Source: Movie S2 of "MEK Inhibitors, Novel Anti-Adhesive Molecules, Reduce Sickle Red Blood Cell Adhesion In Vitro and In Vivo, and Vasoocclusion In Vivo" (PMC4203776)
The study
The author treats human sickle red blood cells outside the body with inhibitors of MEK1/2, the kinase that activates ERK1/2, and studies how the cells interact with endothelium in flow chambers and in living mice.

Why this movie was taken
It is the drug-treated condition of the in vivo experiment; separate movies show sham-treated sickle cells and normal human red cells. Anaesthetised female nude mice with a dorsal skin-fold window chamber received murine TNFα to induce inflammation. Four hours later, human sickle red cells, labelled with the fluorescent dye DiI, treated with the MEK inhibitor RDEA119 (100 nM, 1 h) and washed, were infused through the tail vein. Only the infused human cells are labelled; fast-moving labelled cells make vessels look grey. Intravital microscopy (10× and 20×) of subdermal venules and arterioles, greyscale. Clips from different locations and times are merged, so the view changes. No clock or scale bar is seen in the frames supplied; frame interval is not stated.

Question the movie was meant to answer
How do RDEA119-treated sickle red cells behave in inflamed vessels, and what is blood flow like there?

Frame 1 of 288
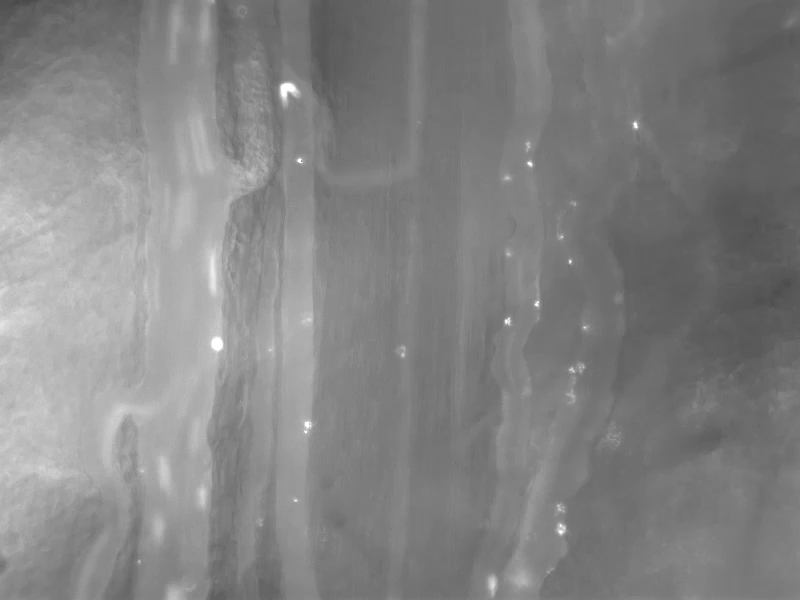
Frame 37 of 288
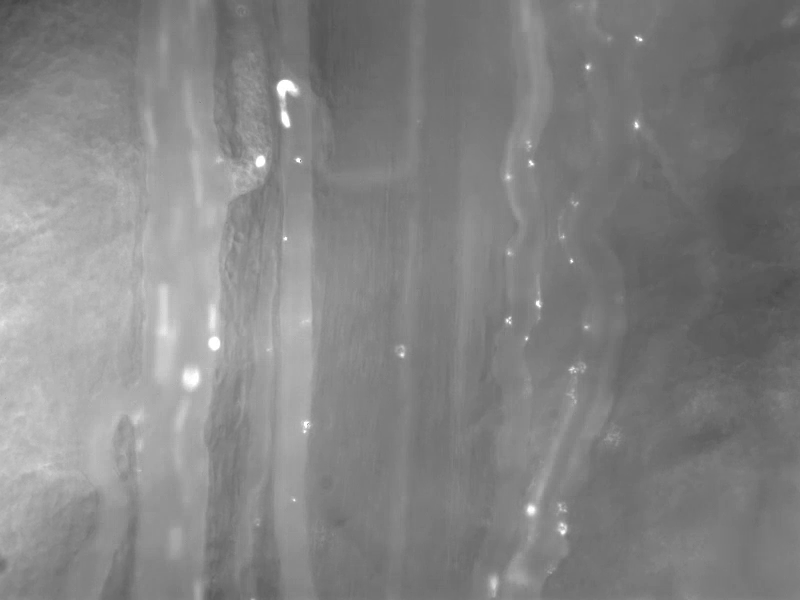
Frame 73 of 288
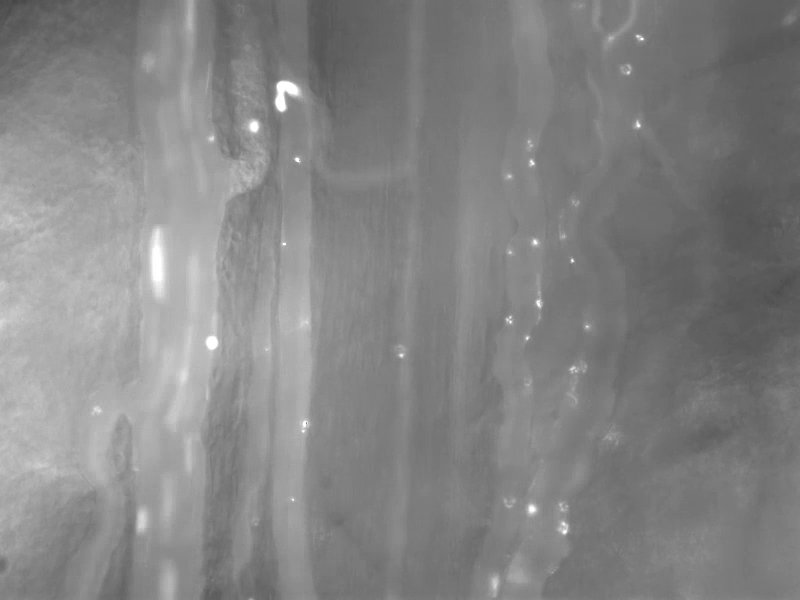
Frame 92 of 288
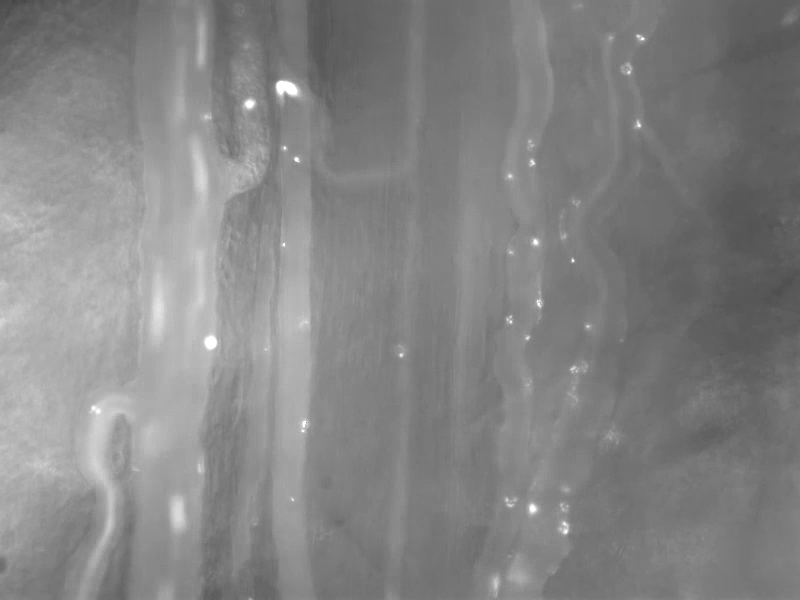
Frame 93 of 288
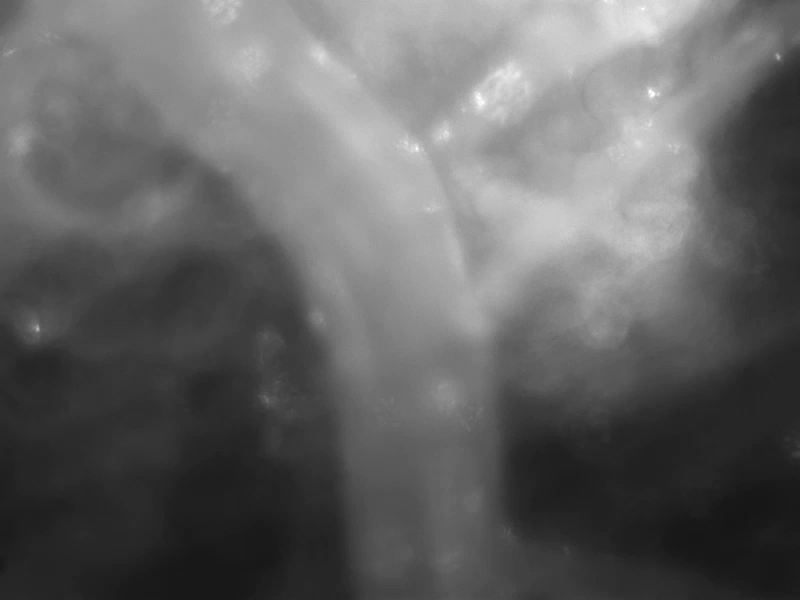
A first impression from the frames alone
Side vessel packed with unlabelled mouse cells draws slowly from the large vessel instead of draining into it. The frames show one labelled cell reaching the mouth of this side vessel by about frame 17. It then creeps away from the junction until frame 92, while trunk streaks and the slow cell move quickly past. The texture of unlabelled cells is resolved only here, which suggests dense, slow, mostly unlabelled contents. If the trunk is a venule, a normal tributary should bring blood in, so outward creep suggests diverging or reversed low-pressure flow, or a downstream obstruction. That would be local stasis not caused by visibly stuck labelled cells. The notes use the side vessel only to explain the slow cell and do not discuss direction, packing or the lack of other labelled cells. Alternatively the trunk is an arteriole or the side vessel is a normal slow shunt.

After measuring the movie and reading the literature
Slow branch draws blood off a venule
In one clip, a side branch of a fast-flowing vessel (probably a small vein) in mouse skin slowly takes blood out of that vessel instead of draining into it, while along one side of its mouth the grainy blood moves back toward the vessel in a steady slow eddy.

What cannot be settled comes first. This is one vessel in one clip, with no vessel-type marker, scale, clock, pre-infusion view or sight of the far end. Cause is untested.

The first reader was right about the movement. One labelled cell climbs the right wall of the large vessel, enters the side vessel at frame 12 and moves away from the junction until the clip ends. The trunk stream moves upward at 63-70 pixels per frame, the cell inside the branch at about one. About nine bright runs pass in the same wall lane, but at most one labelled object is in the branch in any frame.

The deciding test was whether the grainy contents move. They do: the motion is absent in neighbouring tissue and lost when frames are shuffled. Next to the bend the grain moves at 1.0 pixel per frame, the labelled cell at 1.1. So the grain is slow vessel content moving away from the trunk.

The measurement also showed what stills could not. Flow at the mouth is two-way: inward along the downstream lip in 11 of 11 time blocks, back toward the trunk along the upstream wall in 11 of 11, and neither in tissue. It is there before the labelled cell arrives. The vectors turn smoothly between the lanes, as in an eddy driven by the passing stream; that drive is inferred, and no labelled cell was seen to circle. So the branch does not simply draw from the trunk.

The trunk is probably a venule, because another vessel empties into it, but an arteriole is not excluded. A connecting venule with little pressure drop is the ordinary explanation. A partly blocked branch remains a serious rival: texture speed and apparent flux fall deeper in. Against it, the labelled cell does not slow, so the branch is not sealed over that length. The mismatch between cell and grain, 1.2 against 0.65, is unexplained; image plane is my guess.

'Packed with mouse cells' is inference, since slowness alone makes unlabelled cells visible. Nothing ties this to sickle cells or the inhibitor. Neither other movie showed it, but both are weak negatives.

In the passages and figures read, the paper pools vessels by flow class and does not treat direction or recirculation. The nearest papers opened concern microchannels and small-vessel bifurcations. I score it as a real, single, well-measured case of a known kind. A plasma tracer and a view of the far end would settle it.

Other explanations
1. Partly blocked or nearly blind branch with small leak or compaction (25-30%). For: very slow flow, mouth eddy, texture speed falling from 1.0 to 0.35 px/frame inward, apparent in-plane flux falling from 23 to 5 px2/frame. Against: the labelled cell moves inward without slowing to the clip's end, so not sealed over that length.
2. Trunk is an arteriole with an ordinary slow diverging branch (10-15%). For: branch leaves along the flow direction. Against: converging vessel. No stain, so not excluded.
3. Tissue texture, drift or compression (under 2%): tissue 0 of 11 blocks, permuted-time correlation near zero.
4. Contents are packed mouse red cells: plausible, not shown; no mouse-cell or leukocyte label, and slowness alone makes cells visible.
5. Caused by RDEA119, sickle cells or inflammation: untested; n=1 and no baseline.

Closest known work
Nearest opened: PMC5355999 (passages), red-cell aggregates in T-junction microchannels including a low split (Q* about 0.13). Same: slow branch diverging from a faster parent. Different: in vitro; no eddy in passages returned.
PMC13351919 (passages): red cells linger at bifurcations in vivo. Same: slowing at a branch in living tissue. Different: capillary/arteriolar branching, single-cell residence.
PMC4605724 (opened, no keyword match): venular network perfusion under aggregation.
PMC4338063 (not opened, abstract opening only): stasis in skin-fold venules of sickle mice.
Left as new: one in vivo measured example of a probably venous side branch with inflow and return lanes at its mouth. That low-flow side branches can hold eddies, and that venules can interconnect, is recalled general knowledge; the ten searches did not verify it.

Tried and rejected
Tissue texture: rejected. Fully sealed pocket: disfavoured by the labelled cell. Falling in-plane flux (23 to 5 px2/frame): counts for a blocked branch or leak, but 2D velocimetry reads lower than kymograph fits and focus is lost at the top, so undecided. Tributary kymograph: streaks too fast to give direction. Trunk column x=218: uninformative. Slow-texture map: flags the positive vessel but also noise, so not used for counting. S3 velocimetry: zero everywhere, including no positive control, so weak.

